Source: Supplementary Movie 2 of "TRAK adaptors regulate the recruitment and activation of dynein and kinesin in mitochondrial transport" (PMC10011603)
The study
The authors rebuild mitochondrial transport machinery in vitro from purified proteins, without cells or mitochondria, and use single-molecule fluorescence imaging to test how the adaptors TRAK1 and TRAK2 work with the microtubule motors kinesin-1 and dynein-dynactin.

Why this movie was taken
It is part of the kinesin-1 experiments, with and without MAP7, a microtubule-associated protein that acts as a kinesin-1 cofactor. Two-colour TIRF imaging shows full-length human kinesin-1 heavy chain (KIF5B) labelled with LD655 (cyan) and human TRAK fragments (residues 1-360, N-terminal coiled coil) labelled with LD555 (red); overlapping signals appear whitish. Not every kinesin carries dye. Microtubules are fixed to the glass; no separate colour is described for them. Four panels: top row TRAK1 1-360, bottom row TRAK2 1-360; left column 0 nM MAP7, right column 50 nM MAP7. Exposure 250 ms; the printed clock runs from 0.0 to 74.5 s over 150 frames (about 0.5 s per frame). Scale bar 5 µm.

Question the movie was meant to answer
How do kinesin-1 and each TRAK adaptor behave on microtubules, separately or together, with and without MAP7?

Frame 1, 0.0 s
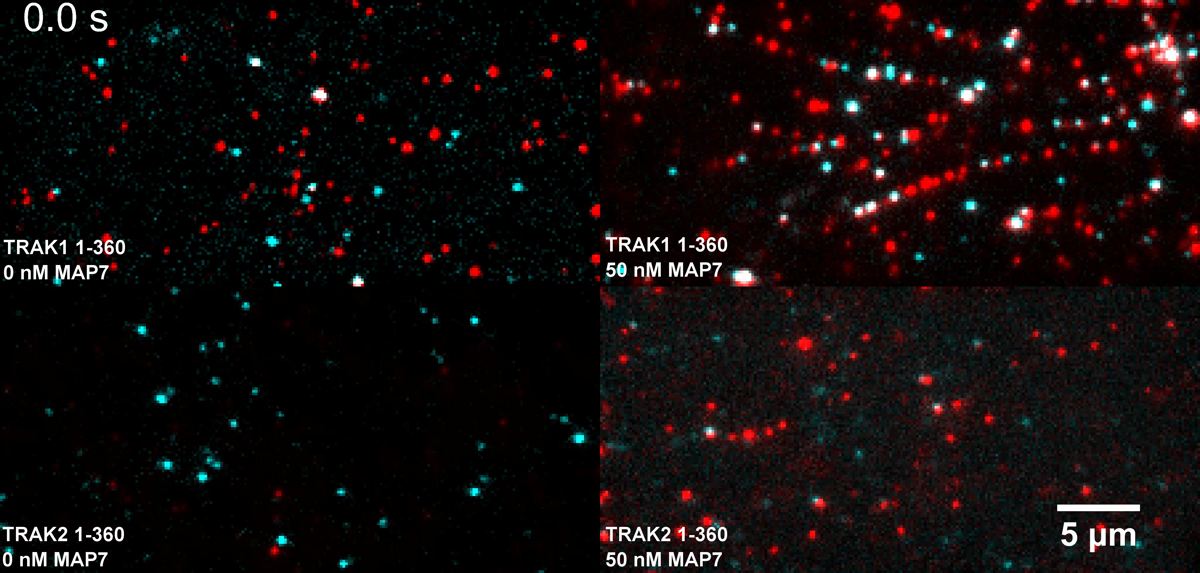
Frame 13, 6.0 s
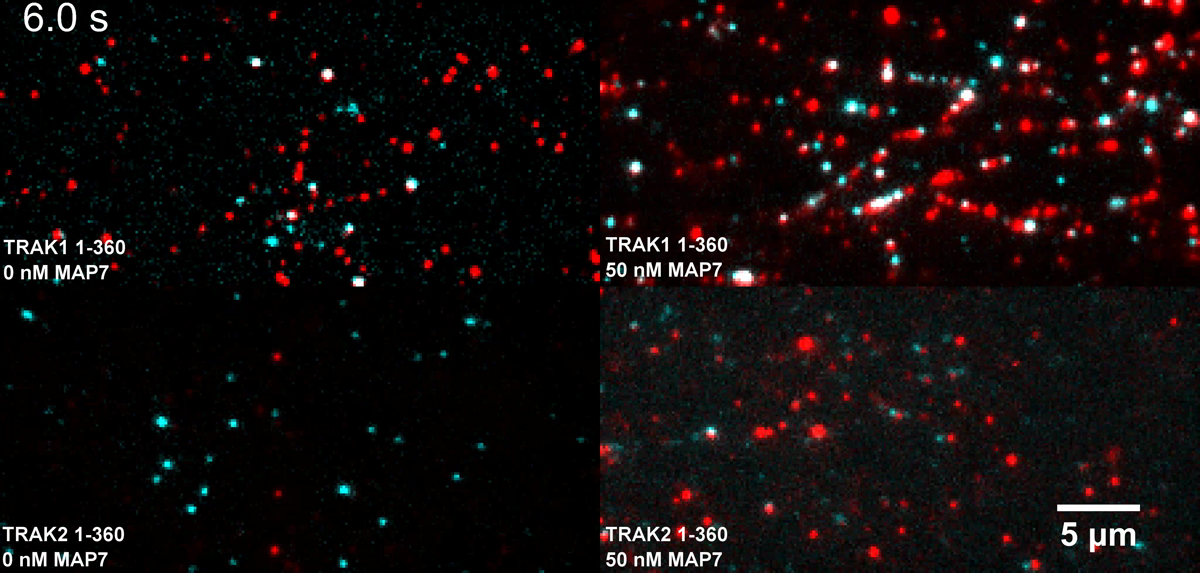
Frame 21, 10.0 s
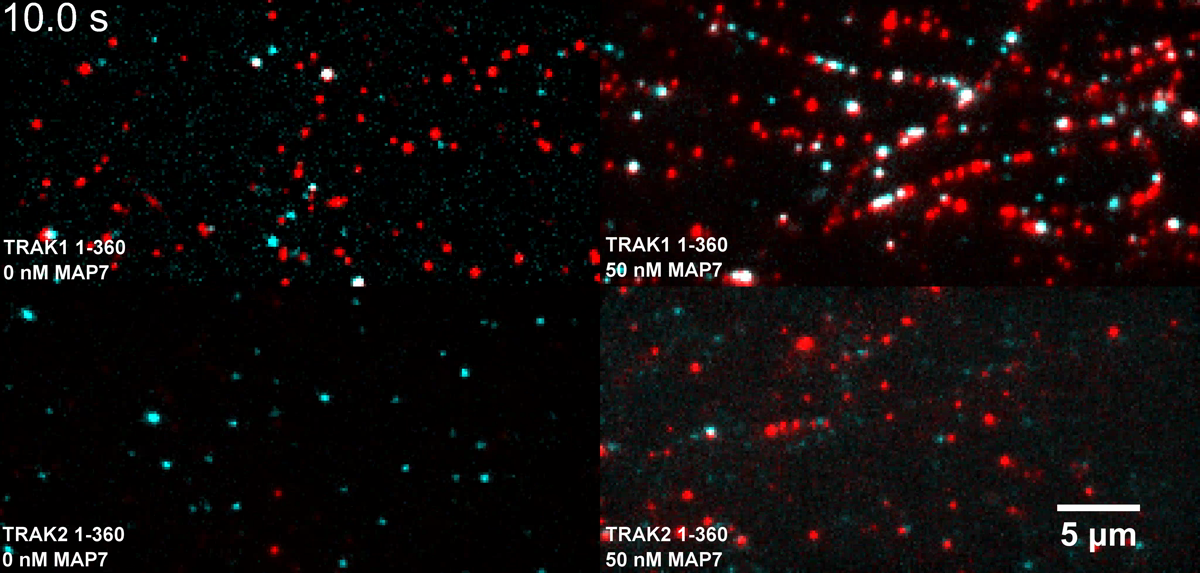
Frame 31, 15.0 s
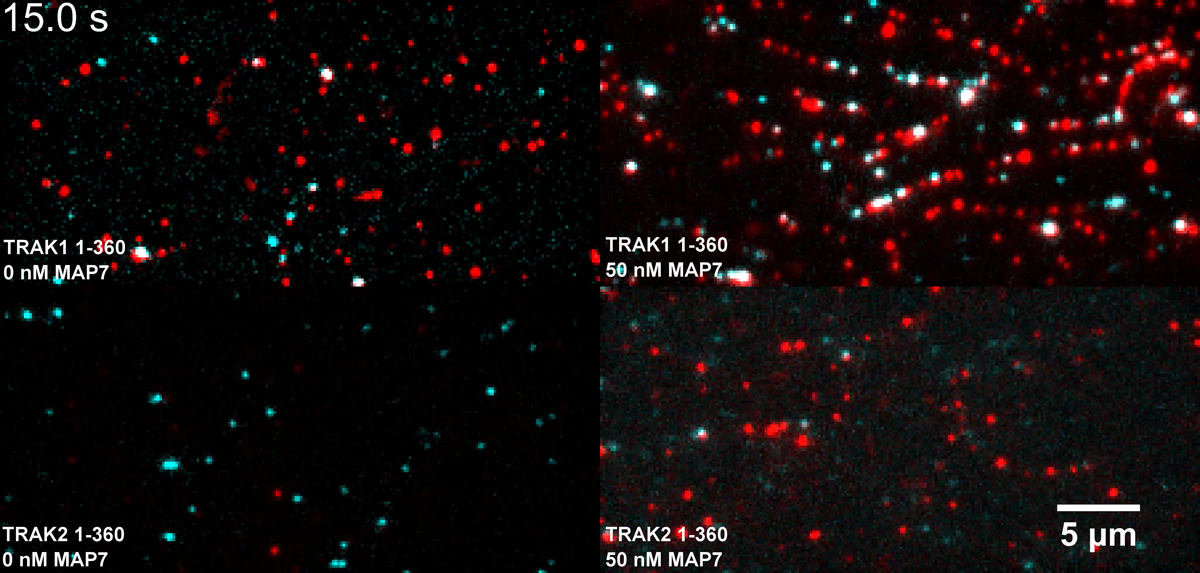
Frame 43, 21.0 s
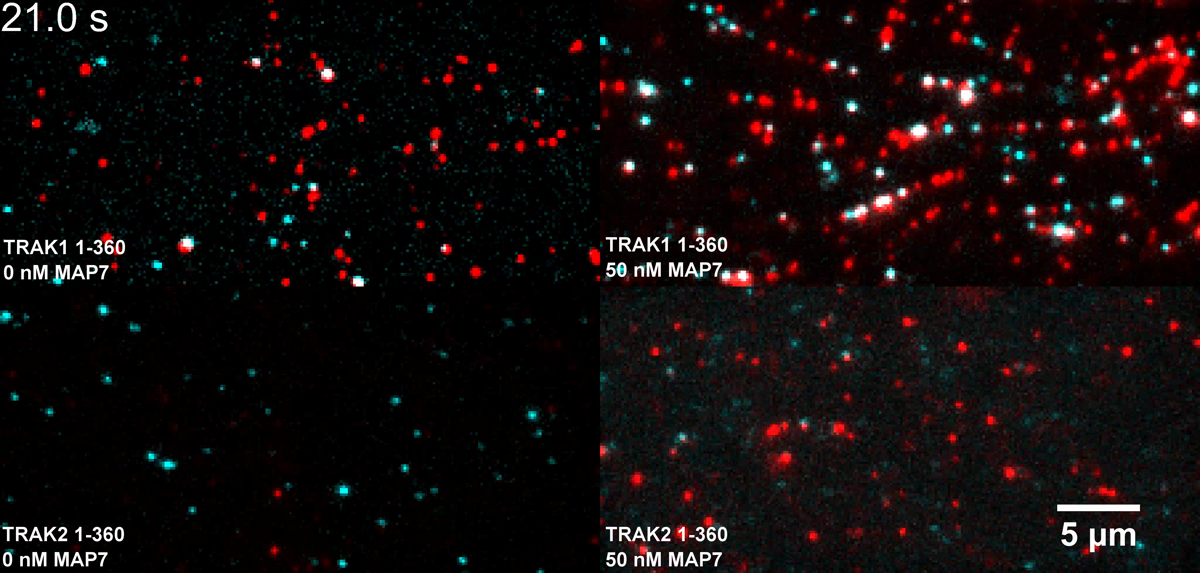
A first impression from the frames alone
Two bright TRAK1-kinesin complexes creep about 0.2 µm/s in opposite directions and cross near 48 s. Seen: a bright co-labelled spot that looks stuck between neighbouring frames shifts steadily rightward for about 55 s, roughly 10 µm in all. It covers about 3.5 µm in the first 25 s, then goes somewhat faster. A second bright co-labelled spot creeps the other way from about 42 s to the end, roughly 6 µm, passing near the first at about 48 s. Distances are rough estimates from the contact sheets. A static kinesin spot nearby does not shift, which argues against stage drift. The notes grouped such spots with stuck or clustered proteins. Inference: a distinct slow, very processive state, 4-6 times slower than ordinary runs. It could be a many-motor cluster with mixed active and inhibited motors, a cluster dragging on glass or a second microtubule, or a complex riding on a gliding microtubule.

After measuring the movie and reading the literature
Bright kinesin spots creep slowly along microtubules
Two very bright spots of the motor kinesin with its adaptor TRAK1 creep along crossing tracks at about a quarter of the speed of ordinary motors running the same way, most likely because each is a clump of several motors, although motor number was not measured.

Not testable here: how many motors each spot holds, because the movie is saturated, and what the unlabelled microtubules do. The cause is therefore inferred.

Seen. Both reported spots (2 of 2) creep. A covers 10.8 µm in 57 s (0.19 µm/s), B 6.9 µm in 28.5 s the other way (0.24 µm/s), while reference spots stay put. A nearly halts at 25-33 s, then moves about twice as fast as before. Fast runs on each lane go mostly the spot's own way (A 14 v 3 red, 6 v 0 cyan; B 4 v 0 in each colour) at 0.75-0.89 µm/s. Opposite directions thus need only two crossing microtubules; the spots pass at about 49-50 s. Static spots on A's lane argue against a gliding track.

Why slow? A and B are at least about twice as bright as fast kinesin spots. In the TRAK1 + MAP7 panel 62 of 87 slow tracks are brighter than the median fast one (p=4e-5), and 23 of 34 long slow tracks across all panels exceed their panel's fast upper quartile. Against this, slow tracks are not significantly brighter in the two TRAK2 panels (9 of 15, 4 of 7), and in TRAK1 without MAP7 only 1 of 9 is. Some creepers are dim. I therefore hold the cluster reading for A and B, at about 65%. Drag on glass and an intrinsically slow motor remain open. Slow tracks without MAP7 and with little red signal (6 of 5 µm or more) suggest that neither TRAK1 nor MAP7 is required.

Do the spots release normal motors? Three cyan runs begin at A or B with no cyan arrival seen behind, but the automatic search placed only 2 of 7 cyan and 0 of 15 red runs exactly there. Landing or hidden arrival would look alike.

Elsewhere, one of three movies opened repeats a steady creep (Movie 4, 0.085 µm/s); Movies 3 and 6 do not show it clearly.

The paper does not discuss this, but Fig. 2b,e and Supplementary Fig. 2c,d contain slow or thick tracks, Supplementary Fig. 2b plots mobile kinesin without MAP7, and 2e plots slow full-length TRAK complexes. Methods exclude pausing complexes from velocity analysis. The nearest paper opened, PMC7305210, reports 266 nm/s for mitochondria sharing several TRAK1 with KIF5B. What is left is modest: similar slowness without an organelle, and a caution that pooled speeds and colocalisations may include clusters.

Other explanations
1. Dragging on glass or a second, crossing microtubule, about 15%. For: stop-and-go movement. Against: steady creep in sparse panels. Not excluded; unlabelled microtubules.
2. Intrinsically slow single KIF5B (partly autoinhibited or damaged), about 12%. For: dim slow tracks and no brightness excess in three panels. Against for A and B: saturated brightness.
3. Traffic or MAP7 crowding, about 5%. For: crowded lane, with red spots close ahead of A. Against: fast co-labelled runs move freely ahead of A; slow tracks occur without MAP7.
4. Gliding microtubule or carried fragment, about 2%. Against: static spots on A's lane stay put. A short unlabelled carried fragment is not excluded.
5. Drift, repeated frames or relay of different complexes, under 1%. Against: checks.

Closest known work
Nearest: PMC7305210 (passages opened). Same: KIF5B with TRAK1 on microtubules, 753 nm/s for full-length complexes, 599 nm/s with pauses for active KIF5B, and 266 ± 148 nm/s when several TRAK1 (three to four dimers) share one mitochondrion. Differs: an organelle is carried there; none is present here. Left as new: only that bright organelle-free KIF5B-TRAK1 spots go about equally slowly, on lanes with ordinary fast runs.
PMC6904222 (passages opened): in teams of 2-8 kinesin-1, about one-third resist and slow the cargo. Same idea of internal braking; differs in DNA-tethered gliding and higher speeds.
PMC10907169 (passages opened): mentions aggregation and increased motility of the KIF5A exon-27 mutant, citing papers I did not open; different isoform and no slowing described there.
PMC9365671 (abstract only): autoinhibition and MAP7; no cluster statement seen.

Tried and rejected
A free-running tracker swapped A onto B after their crossing and ended B after one frame; re-tracked with waypoints. Movie 4 speeds in a check used a panel separator as the scale bar: discarded and replaced. Movie 3's apparent 54 s slow track is a stationary spot followed by a normal run; Movie 6's slow averages include pauses; neither counted. "All slow spots are bright" was tested and rejected: true as a tendency in 1 of 4 panels, reversed in one. "A red run overtakes A" was dropped: the zoom shows that run fading into clutter behind A. A check failed for memory and was redone.

